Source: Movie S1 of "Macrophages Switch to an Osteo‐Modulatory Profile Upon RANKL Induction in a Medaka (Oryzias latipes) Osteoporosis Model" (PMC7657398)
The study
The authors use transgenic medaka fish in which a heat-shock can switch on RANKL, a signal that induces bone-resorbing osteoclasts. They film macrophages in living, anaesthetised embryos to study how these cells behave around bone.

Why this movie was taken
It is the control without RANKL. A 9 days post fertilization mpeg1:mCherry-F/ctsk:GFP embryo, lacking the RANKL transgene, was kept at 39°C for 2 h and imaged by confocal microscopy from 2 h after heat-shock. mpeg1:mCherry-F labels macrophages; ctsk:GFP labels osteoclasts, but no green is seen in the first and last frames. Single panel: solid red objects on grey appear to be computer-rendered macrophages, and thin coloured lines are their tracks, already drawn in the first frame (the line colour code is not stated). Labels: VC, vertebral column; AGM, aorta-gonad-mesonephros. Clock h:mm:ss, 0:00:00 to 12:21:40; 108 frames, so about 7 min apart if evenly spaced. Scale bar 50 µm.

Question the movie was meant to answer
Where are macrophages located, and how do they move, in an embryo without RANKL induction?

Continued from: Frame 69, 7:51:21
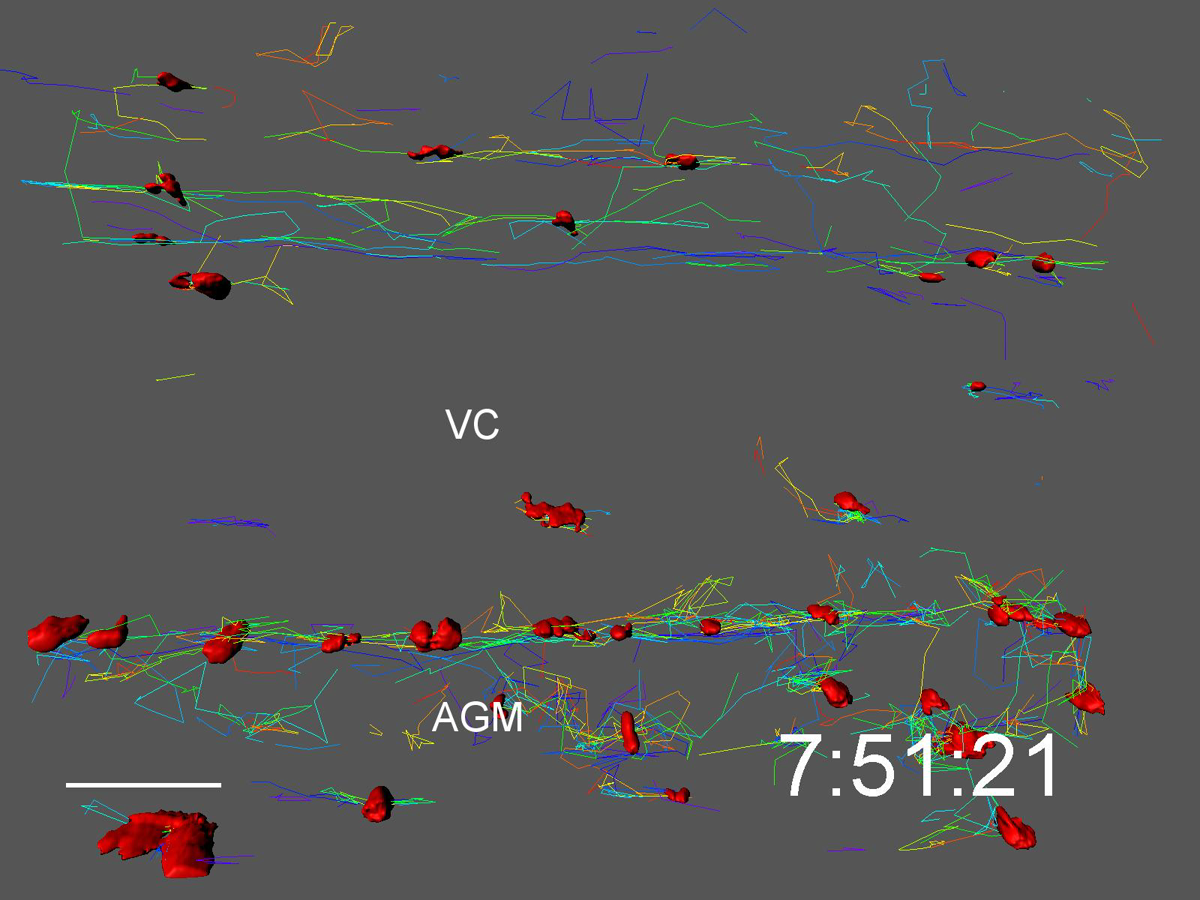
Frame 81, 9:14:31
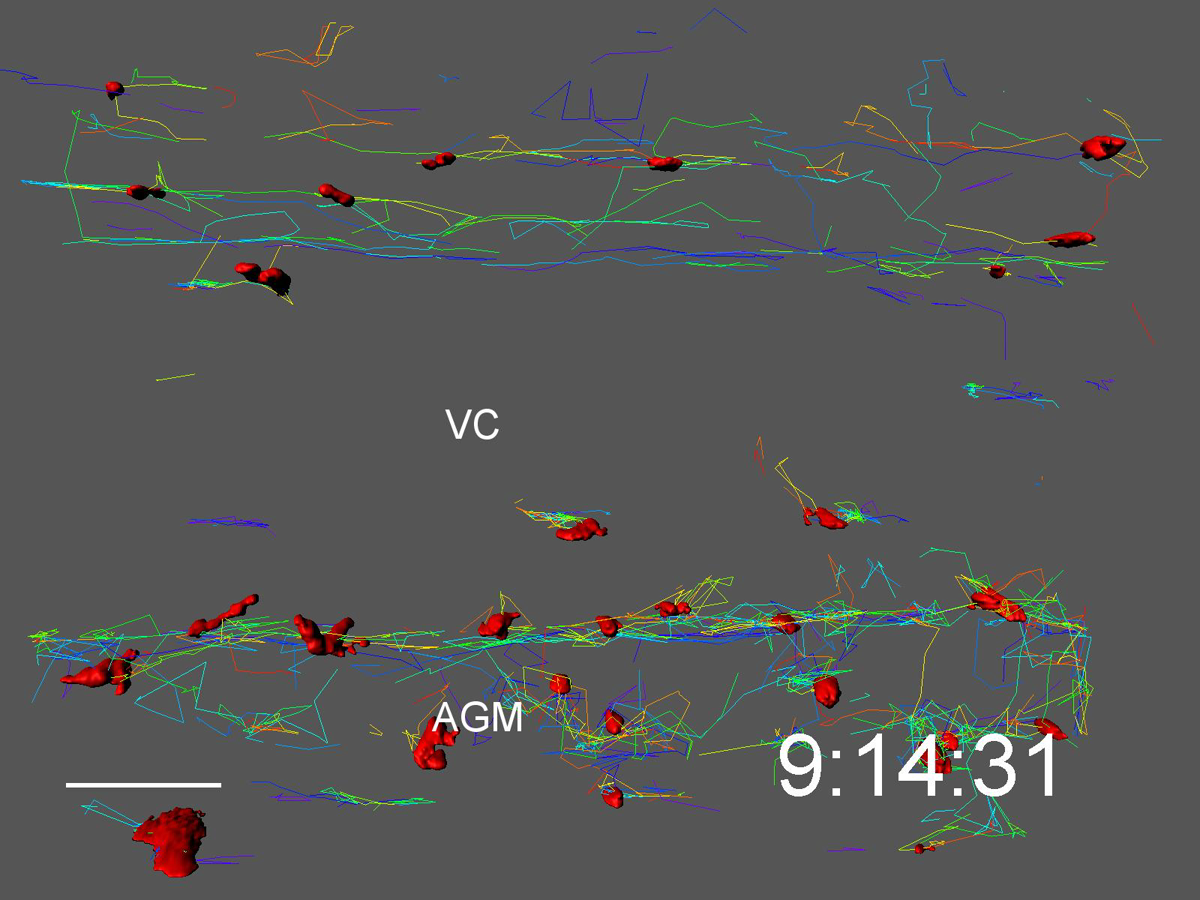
Dorsal macrophages now reverse almost together, so a shared transient cue may act on them and my claim of independent repolarisation was too strong. On the most dorsal main route, one macrophage advances about 42 µm in 42 minutes (1 µm/min), then retraces nearly all of it; its neighbour and another at the field's edge turn at about the same time. Whole-embryo drift is unlikely, because the macrophage at the column's dorsal margin stays put meanwhile and another moves the opposite way.

Beside bone, the ventral neighbour's columnward move proves a brief excursion: the cell returns within 14 minutes and later shifts about 10 µm axially. The dorsal-margin macrophage shifts about 18 µm along the axis only at the end. Level with the column, the small resident fades out, while a larger macrophage appears near the other end of the field, slides about 13 µm and lingers for about half an hour before it too is lost. It perhaps crossed the depth imaged; neither visit leads to accumulation. No ctsk:GFP appears.

Below the AGM, one macrophage lingers, then probably climbs about 22 µm into it, continuing the local exchange.

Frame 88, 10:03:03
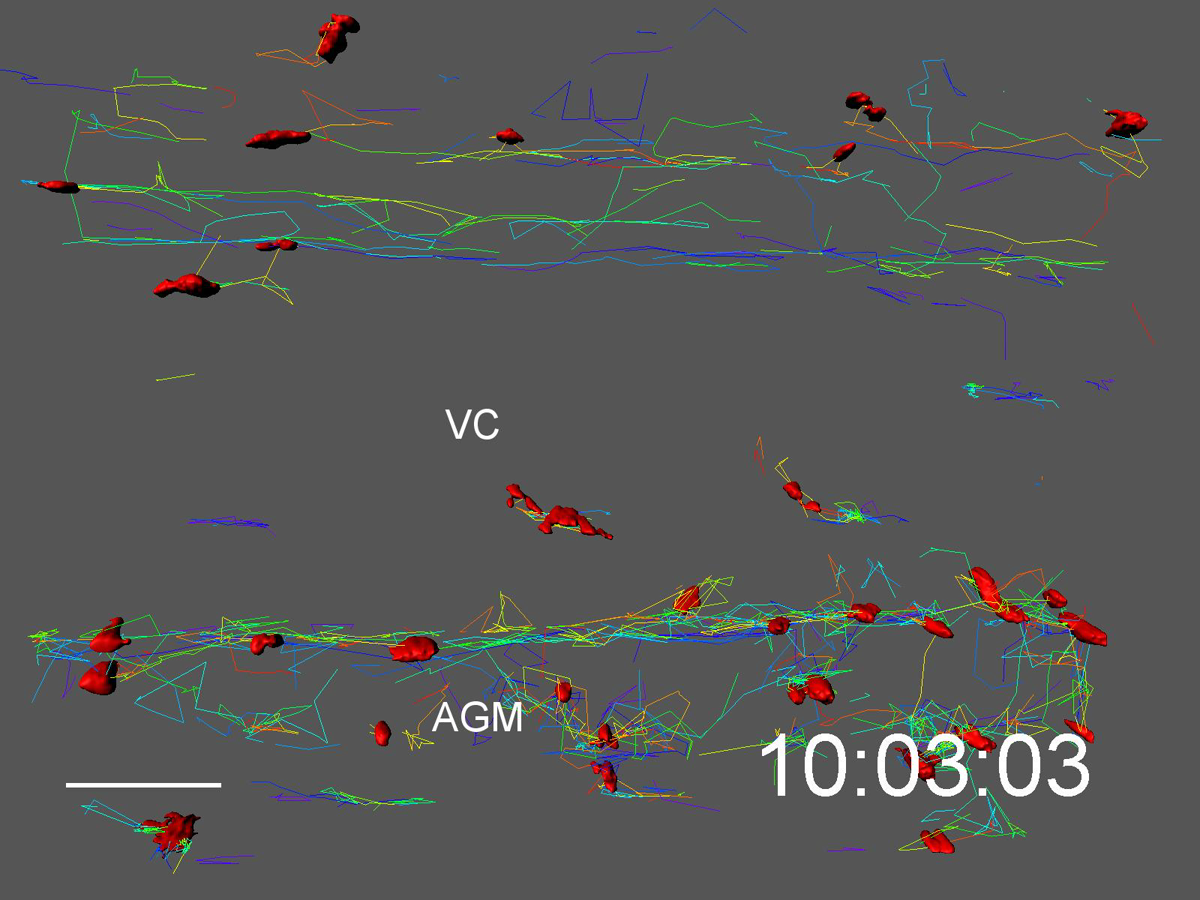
A macrophage beside bone makes the deepest excursion from the ventral margin so far, then turns back, so proximity is still not leading to retention. From the vertebral column's ventral margin it draws in its body and moves about 23 µm toward and along the column in 28 minutes, rounds up and lingers about 14 minutes, then retreats roughly 13 µm as two small lobes. My view that marginal cells only slide or probe briefly was too narrow, though projection cannot show whether it touched bone. Its ventral neighbour meanwhile stretches to about 40 µm. The dorsal-margin macrophage also strays, staying some 28 µm from its usual site for about half an hour before sliding 22 µm back to it in the last 7 minutes, which again looks like tethering to a place. No ctsk:GFP appears.

In the AGM, a macrophage climbs about 20 µm to the strip in 14 minutes and stays, one of the clearer upward transfers.

Dorsally, three macrophages advance one way, one by 40 µm in 14 minutes, while another moves oppositely and a fifth apparently crosses routes. Any shared cue behind the earlier reversal was therefore brief, or the synchrony was chance.

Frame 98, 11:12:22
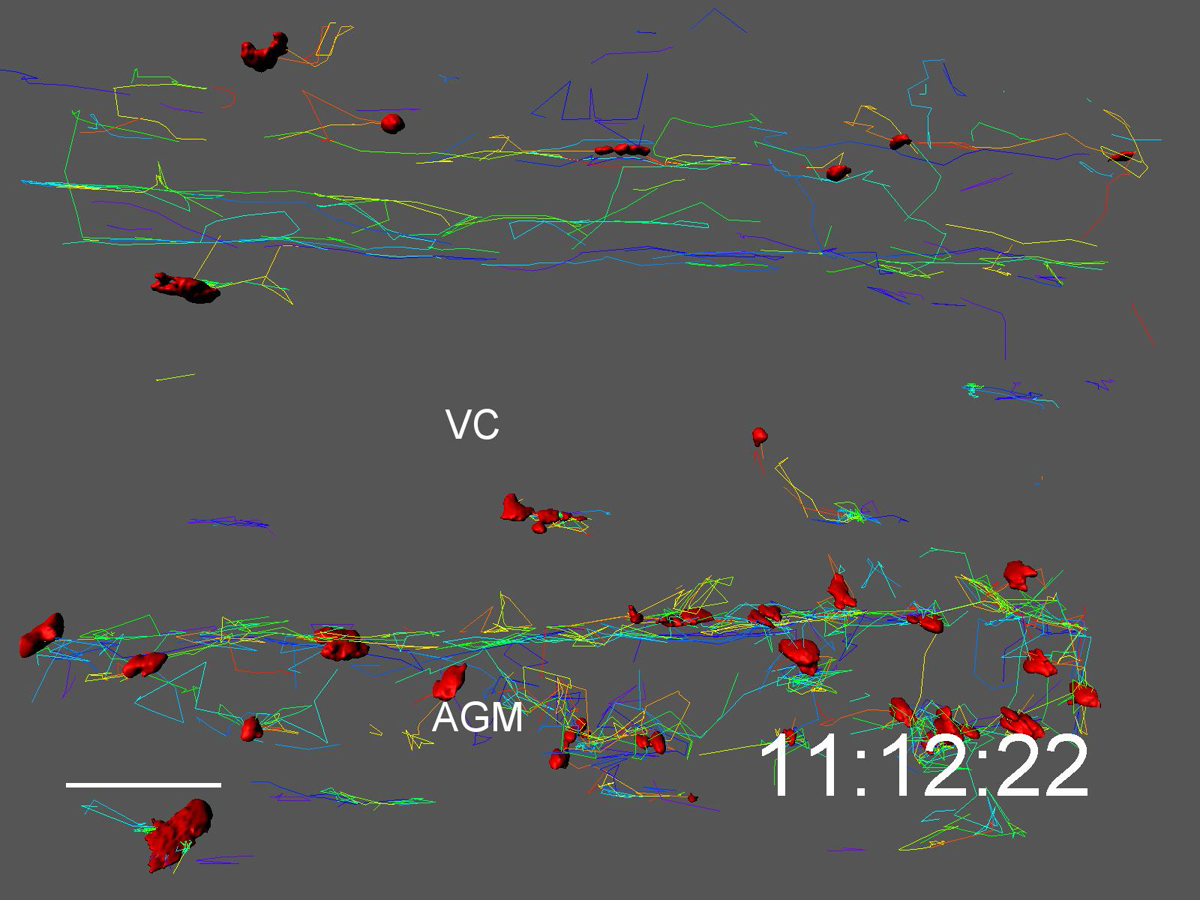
A macrophage at the vertebral column's ventral margin now makes a second and deeper excursion, showing that crossing over the column from this side does not require induced RANKL. Its first excursion ends completely: it returns to its margin site and stays about 35 minutes. It then elongates and shifts roughly 21 µm in 7 minutes (3 µm/min), and a small body soon lies about 17 µm farther in, near the column's middle in projection, and rounds up. It is probably the same cell, partly out of the rendered depth, because the small body appears where the stretched cell's tip had reached; but its track is separate and bone contact is unproven. The other ventral-margin macrophage repeatedly branches and contracts around its place, and no ctsk:GFP appears.

Dorsally, one macrophage covers about 26 µm in 14 minutes, then stalls; another slows and rounds up. The two routes nearest the column empty of visible cells, so patrol traffic fluctuates.

Below, one macrophage climbs about 15 µm within the AGM without reaching the strip, while a crowded AGM cluster loosens into separate bodies.

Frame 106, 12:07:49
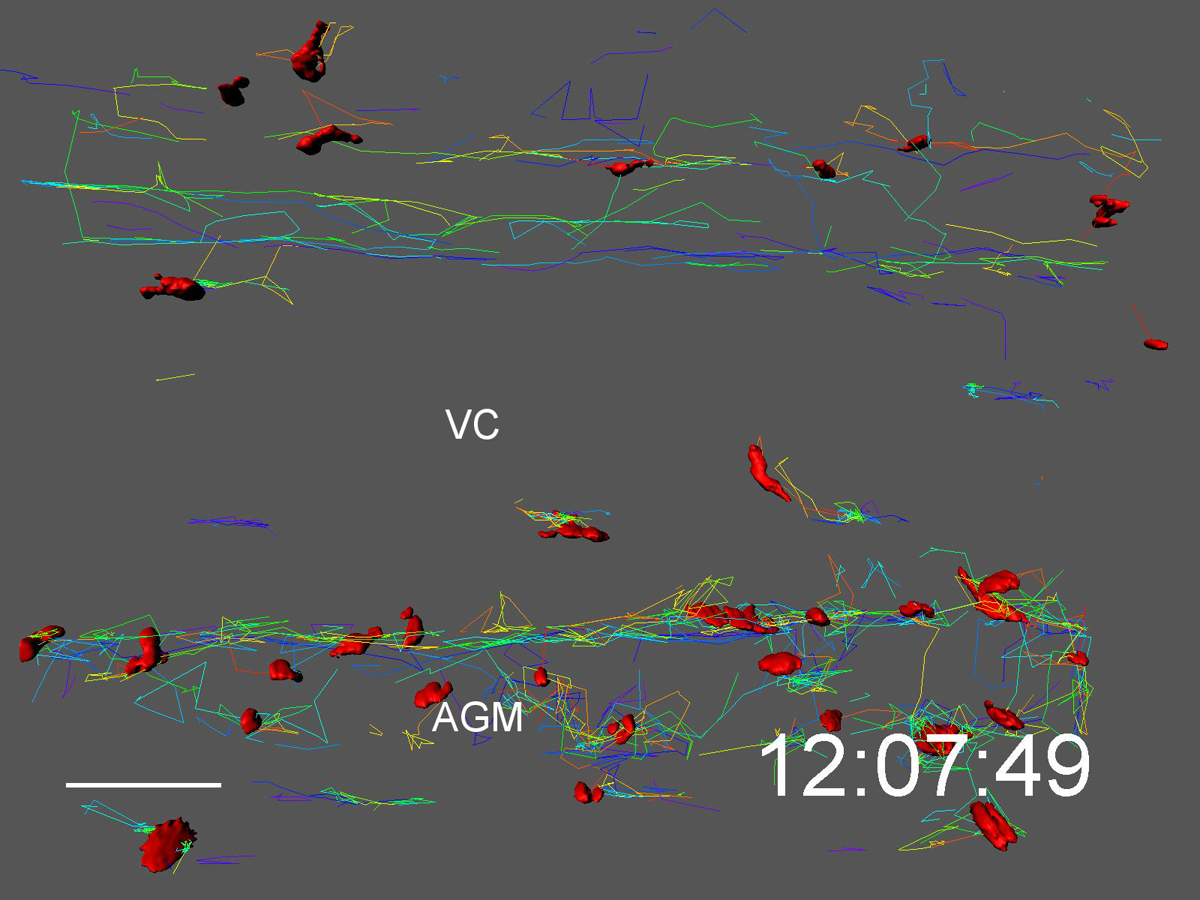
Near the end of the recording, a macrophage is repeatedly visiting the vertebral column rather than settling there. The small round body near its middle enlarges and backs out in steps, covering about 28 µm in 21 minutes, and is at the old margin site by 28 minutes. These unbroken steps support my view that it was the same cell partly out of the rendered depth; a strip macrophage that reached columnward meanwhile falls back and is unlikely to have replaced it. The returned cell lingers about 14 minutes, then elongates and shifts about 20 µm back over the column in the last 7 minutes (3 µm/min), probably reusing a favourable path. The other ventral-margin cell slides about 15 µm axially and stays. No ctsk:GFP appears.

Dorsally, a newcomer travels about 50 µm, fastest midway (nearly 4 µm/min), then stalls near two others, while another macrophage leaves its axial route toward the column. Along the strip, a 29 µm chain re-forms, so crowding there remains local.

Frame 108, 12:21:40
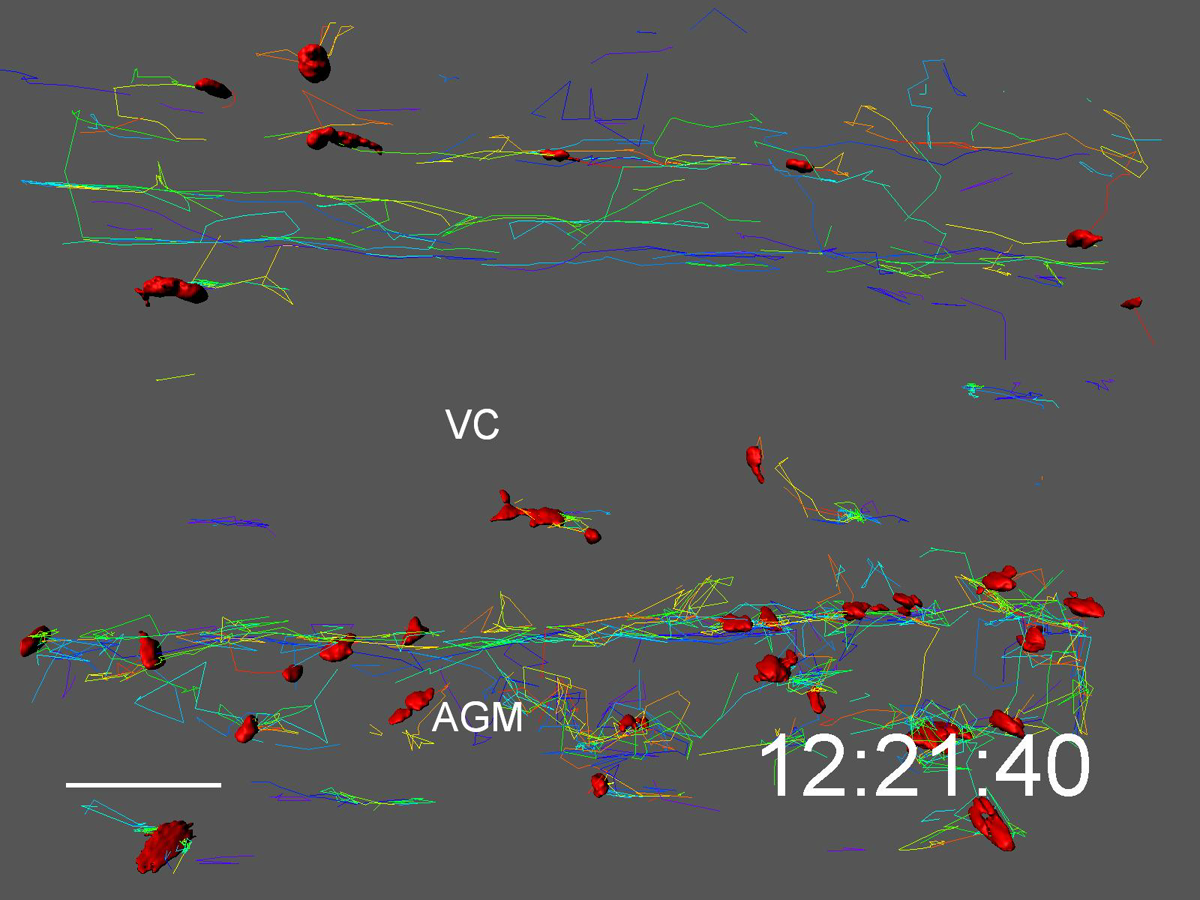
Macrophages finish the recording still patrolling, and the visitor over the vertebral column is there as filming ends, so its retreat or settling cannot be judged. It withdraws its long rear into a small body, then enlarges and eases about 6 µm back ventrally; changing depth could exaggerate its shrinking. The other ventral-margin macrophage stretches from about 23 to 35 µm behind a forked front, with a bulbous rear still attached, probably exploring before it crawls; its dorsal-margin counterpart holds its site.

Dorsally, one macrophage crawls steadily along its route, about 24 µm (1.7 µm/min), while another moves about 15 µm away from the column, then stops. At the far end, one apparently climbs 17 µm to the strip as another sinks about 9 µm, and the nearby chain breaks up.

Over 12 hours without induced RANKL, macrophages concentrate dorsally and around the strip and AGM. Visits to the column occur, but neither accumulation nor visible ctsk:GFP follows.

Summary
Macrophages, marked by mpeg1:mCherry, patrolled the trunk for 12 hours without induced RANKL, moving differently in each tissue region. Dorsal to the vertebral column, slender cells crawled both ways along axial routes, typically at 1–4 µm/min, stretching, pausing, reversing and sometimes crossing between routes (110 µm before 2:46:21; 115 µm before 7:51:21). Ventrally, bulkier cells shuttled between the AGM and the strip beneath the column; apparent transfers ran both ways, clearest around 3:41:49, 5:04:59 and 10:03:03, with short-lived clusters. At the column's margins, a few macrophages held sites for hours while extending and withdrawing processes. Level with mid-column, a few small ones were present from the start at one end of the field, usually one at a time from about 1 h until about 8:40. Cells approaching from the strip turned back by 3:27:57 or left by 5:04:59. From about 9:30, a ventral-margin macrophage went out over the column and back twice, and was over it a third time at 12:21:40. Protrusion, anchoring and rear contraction probably drive this movement, with vessels or tissue boundaries guiding it. The population redistributed without gathering on bone.

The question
Macrophages lie mainly dorsal to the vertebral column and ventrally in the strip and AGM, with few at its margins and usually none to two over its middle. They move axially in the dorsal tissue, locally and in both directions ventrally, and mostly shuttle or probe in place beside bone. The movie answers this clearly for broad distribution in this one embryo: rendered bodies over the column fell from about six or seven in the first 2 h to about four in the last 2 h, and their share of macrophage area from about 18% to 12%. In the authors' RANKL-induced movie, the column's share of macrophage signal rose from about 16% to 47% over 18 h. That comparison is rough, because one movie shows rendered surfaces and the other raw fluorescence. Bone contact is answered only partly, because bone is unlabelled, depth is projected and visits occur. No ctsk:GFP appeared, but a display of rendered macrophages tests this weakly. The effect of heat itself needs unheated embryos. Rendered area fell by about a third overall, mostly early, so some losses of small cells may be fading or focus.

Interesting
Macrophages at the column's margins occupied the same sites for most of the recording, despite excursions and dropouts; the dorsal one strayed about 28 µm and came back to its place by 10:03:03. They may be a resident population held by local adhesion or survival signals. I am moderately sure of the persistence, less of single-cell identity. Photoconverting them beside an osteoblast reporter, then ablating them, would test residence and replacement.

AGM and strip macrophages exchanged places in both directions. The strip could be a vessel wall used as a corridor, or a reservoir of cells. I am fairly confident of traffic, but contacts obscure individuals. Photoconverting AGM macrophages in a vessel-reporter line would measure exchange.

Visits over the column from the ventral margin became deeper after about 9:30, apparently reusing one path. This could reflect a local cue, such as a bone-growth site or slight damage, or chance; confidence in a cause is low with probably one cell. Bone and cell-death labels, unheated controls and replicate embryos filmed from different start times would separate these.

